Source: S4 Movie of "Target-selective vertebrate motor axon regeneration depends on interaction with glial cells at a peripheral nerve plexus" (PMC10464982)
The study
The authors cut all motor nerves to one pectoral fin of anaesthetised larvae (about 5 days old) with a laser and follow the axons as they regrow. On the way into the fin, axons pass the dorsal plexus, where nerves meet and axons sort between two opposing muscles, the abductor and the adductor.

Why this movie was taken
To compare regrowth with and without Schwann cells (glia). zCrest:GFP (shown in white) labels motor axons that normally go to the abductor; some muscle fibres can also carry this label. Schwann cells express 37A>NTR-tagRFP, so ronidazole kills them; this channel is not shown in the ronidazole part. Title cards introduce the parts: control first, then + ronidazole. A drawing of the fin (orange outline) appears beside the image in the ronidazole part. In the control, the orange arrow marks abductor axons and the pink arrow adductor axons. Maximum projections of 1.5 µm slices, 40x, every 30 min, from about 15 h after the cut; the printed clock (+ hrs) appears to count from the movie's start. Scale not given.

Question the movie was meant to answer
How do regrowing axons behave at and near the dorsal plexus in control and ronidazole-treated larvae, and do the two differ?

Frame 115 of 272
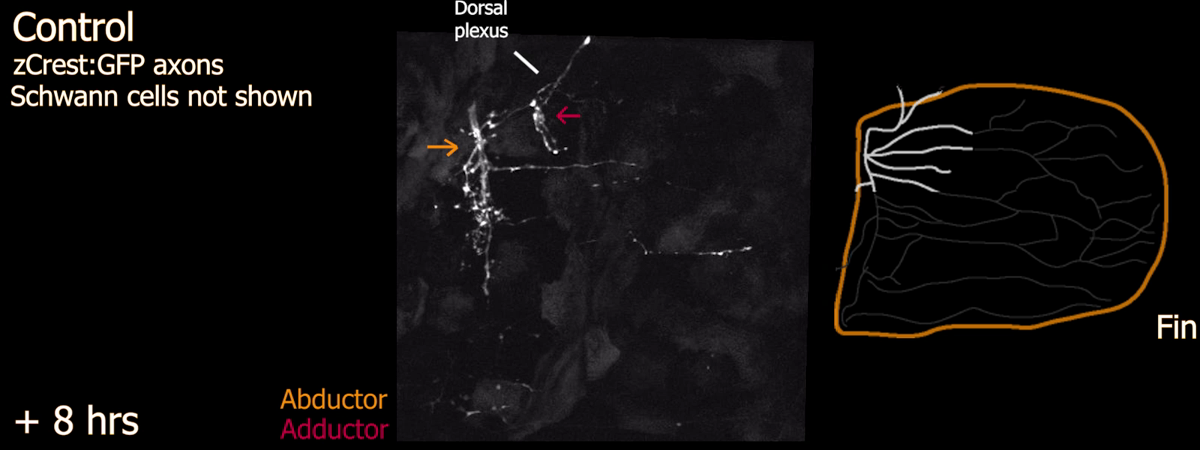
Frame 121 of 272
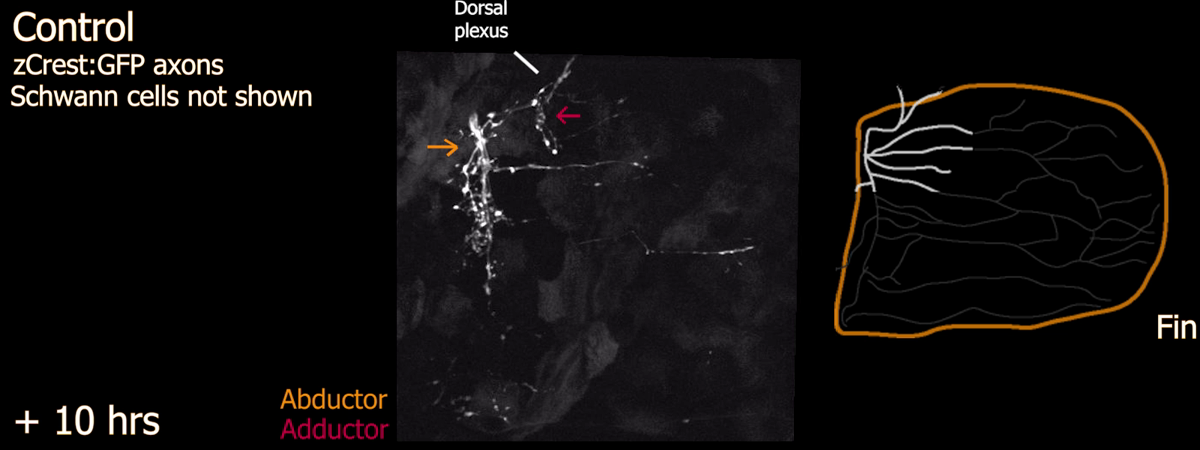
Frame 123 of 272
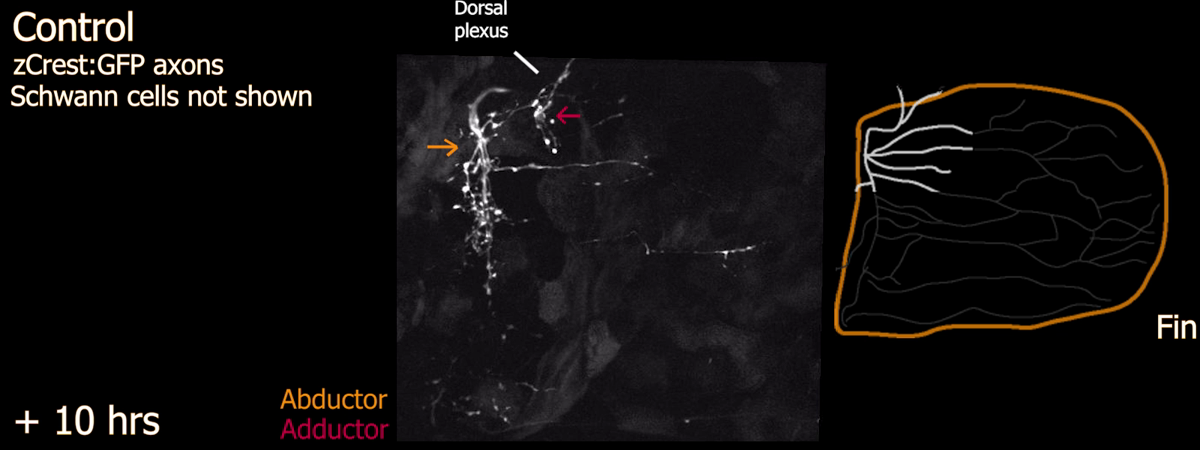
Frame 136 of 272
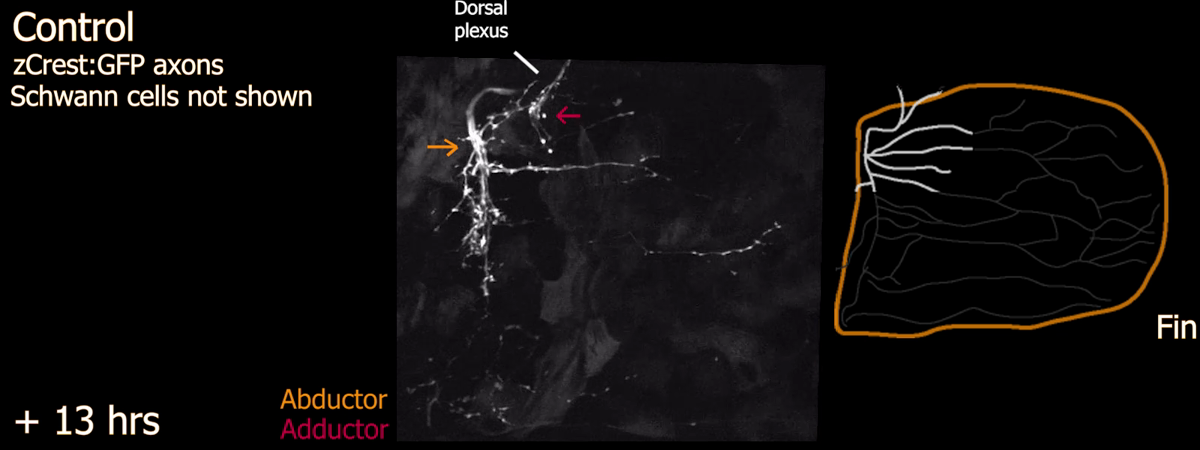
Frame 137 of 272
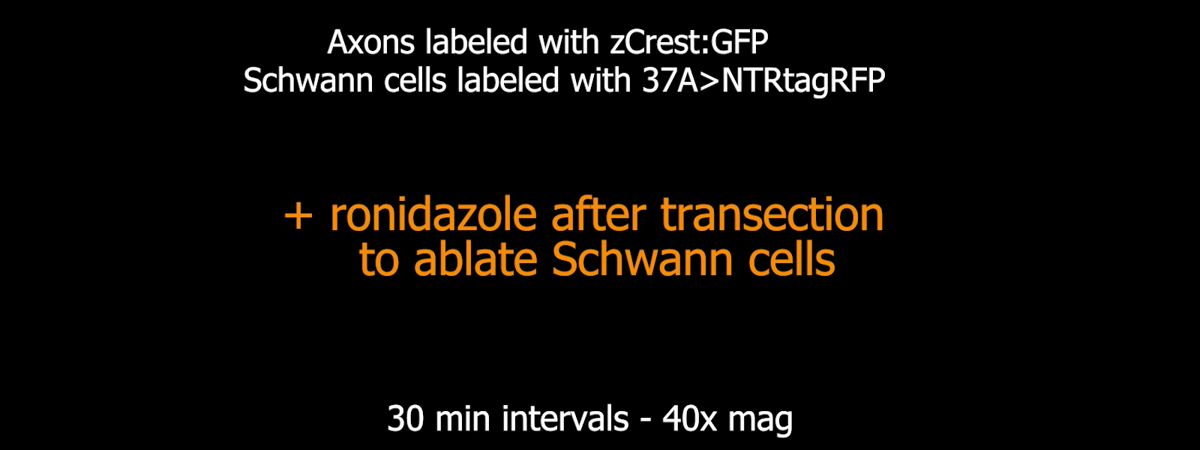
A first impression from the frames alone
Distal axon survives and turns after its parent branch has withdrawn. Seen: at +3 h a very thin process joins the distal axon to the forked adductor-side branch. By +5 to +8 h the neighbouring ends of that branch have pulled back and the link is barely visible, yet the distal part brightens, advances, pauses, then lengthens and bends by +13 h. Known: a severed piece would be expected to degenerate rather than grow. Inference: either a very thin shaft still supplies it, so retraction is decided separately for each sister branch or axon, or a cut-off tip kept growing for hours. Both would be unusual under a simple whole-branch correction.

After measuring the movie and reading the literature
Misrouted axon keeps growing while its neighbours retract
In one healing zebrafish fin, one misrouted nerve fibre persisted and lengthened while other misrouted fibres of its bundle pulled back, a mixed outcome the authors already describe; its attachment late in the movie could not be measured.

What cannot be shown comes first: whether the distal axon is still attached late in the movie. The movie cannot measure it, and raw stacks or a cut of the link are not available. Everything here is 1 axon in 1 control fin.

The observation itself holds. A thin process leaves the forked adductor-side branch at frame 85, descends along a muscle fibre, turns outward and becomes the distal axon. Its link is plain at frames 89-95, then fades: the horizontal part falls from 17-19 grey levels to 4-5, with a gap in its middle by frames 131-135. The vertical part is not seen from about frame 109. Meanwhile the fork withdraws to bulbs. The distal part gains signal; its tip reaches about x=740 by frame 107, stalls until 123, then advances another 33 px or so and bends.

A severed tip growing for hours is not the best reading, though it is not excluded. The movie projects both muscles together, and a dim shaft is easily buried. My ridge search found no late link, but it also failed to pick out the link when it was visible, so it is uninformative. The paper's Fig 6D separates the muscles by colour: its middle panel shows one continuous shaft, and its last panel, with the branch reduced to bulbs, still shows a faint line from below them toward the bend, with gaps. That is judged by eye. Timing helps modestly: the tip outlasts the visible link by about 6 h on the printed clock, while cut axons in this fin fragment by 5 h and lateral-line axons start at about 3 h. The printed clock and Fig 6D times appear not to match, which weakens this.

The likely story is ordinary: several misrouted axons left together, most retracted, and one stayed on a thin shaft. S2 also shows some misrouted axons outlasting retracting neighbours on faint or beaded shafts, but no renewed growth, and one of these may itself be shortening. S3 cannot test it.

The authors already say this. They report misrouted fascicles that retract beside others that extend and persist; the Discussion says branches of one misrouted fascicle can differ in fate; and they pictured this axon as mistargeted. Asynchronous, local branch loss is known for developing motor axons.

What is left is small: the thinned shaft, pause and bend of one axon. Cause, and whether the decision is per axon or per branch, are untested.

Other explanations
1) Detached tip that keeps growing for hours: about 8%. For: link not measurable after about frame 109, gaps in it. Against: faint residual line in Fig 6D; growth without fragmentation over about 6 h on the printed clock when cut axons fragment by 5 h, subject to the clock doubt.
2) Supply from a thin abductor-side axon whose tip lies near (545,218): about 5%. For: it nears the shaft in projection from frame 101. Against: the distal axon existed earlier and came from the fork, and the authors colour the two differently.
3) Supply from another nerve or outside the volume: about 4%. Against: outgrowth from the fork is seen.
4) Within the favoured reading, per-axon versus per-branch retraction cannot be told; separate axons are more likely, since two or three strands are visible at frame 99.
5) Drift, focus or scaling: rejected for branch withdrawal and distal growth. Local registration changes by at most 2.7 px per step, and other axons brighten rather than fade. Focus may add to link dimming.

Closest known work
PMC10464982 (source, opened) is nearest: same phenomenon, stated for branches of one fascicle, and this axon is pictured. Left as new: only the thinned shaft, the pause and the later bend of 1 axon.
PMC3383738 (opened, passages): mouse neuromuscular junctions; cites asynchronous, locally decided loss of one axon's branches and shows retracting axons can regrow; development, not regeneration.
PMC3780720 (opened, passages): detached zebrafish lateral-line axons begin fragmenting at about 3 h; sensory axons.
PMC6234026 (abstract only): ALS mouse motor units dismantled asynchronously with simultaneous sprouting; disease, long timescale.

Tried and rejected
Ridge search for the vertical link: no peak at the true path in late frames, but at frames 97-107, when the link is visible by eye, its score (0.65-0.71) was no better than some muscle-edge offsets (up to 0.81), so it fails its own positive control and says nothing either way. Profile below the bulbs: broad hump only. Tip tracker invalid before frame 101. First script failed on import. S2 fixed-window table is drift-affected; by eye the lower thin S2 axon ends nearer in later frames, so a faint shaft with a bright end may also be a stage of loss. Searches for growing severed axons found nothing on point. An earlier draft put the detached-tip survival at 13 h; the correct span after the link is lost is about 6 h on the printed clock.

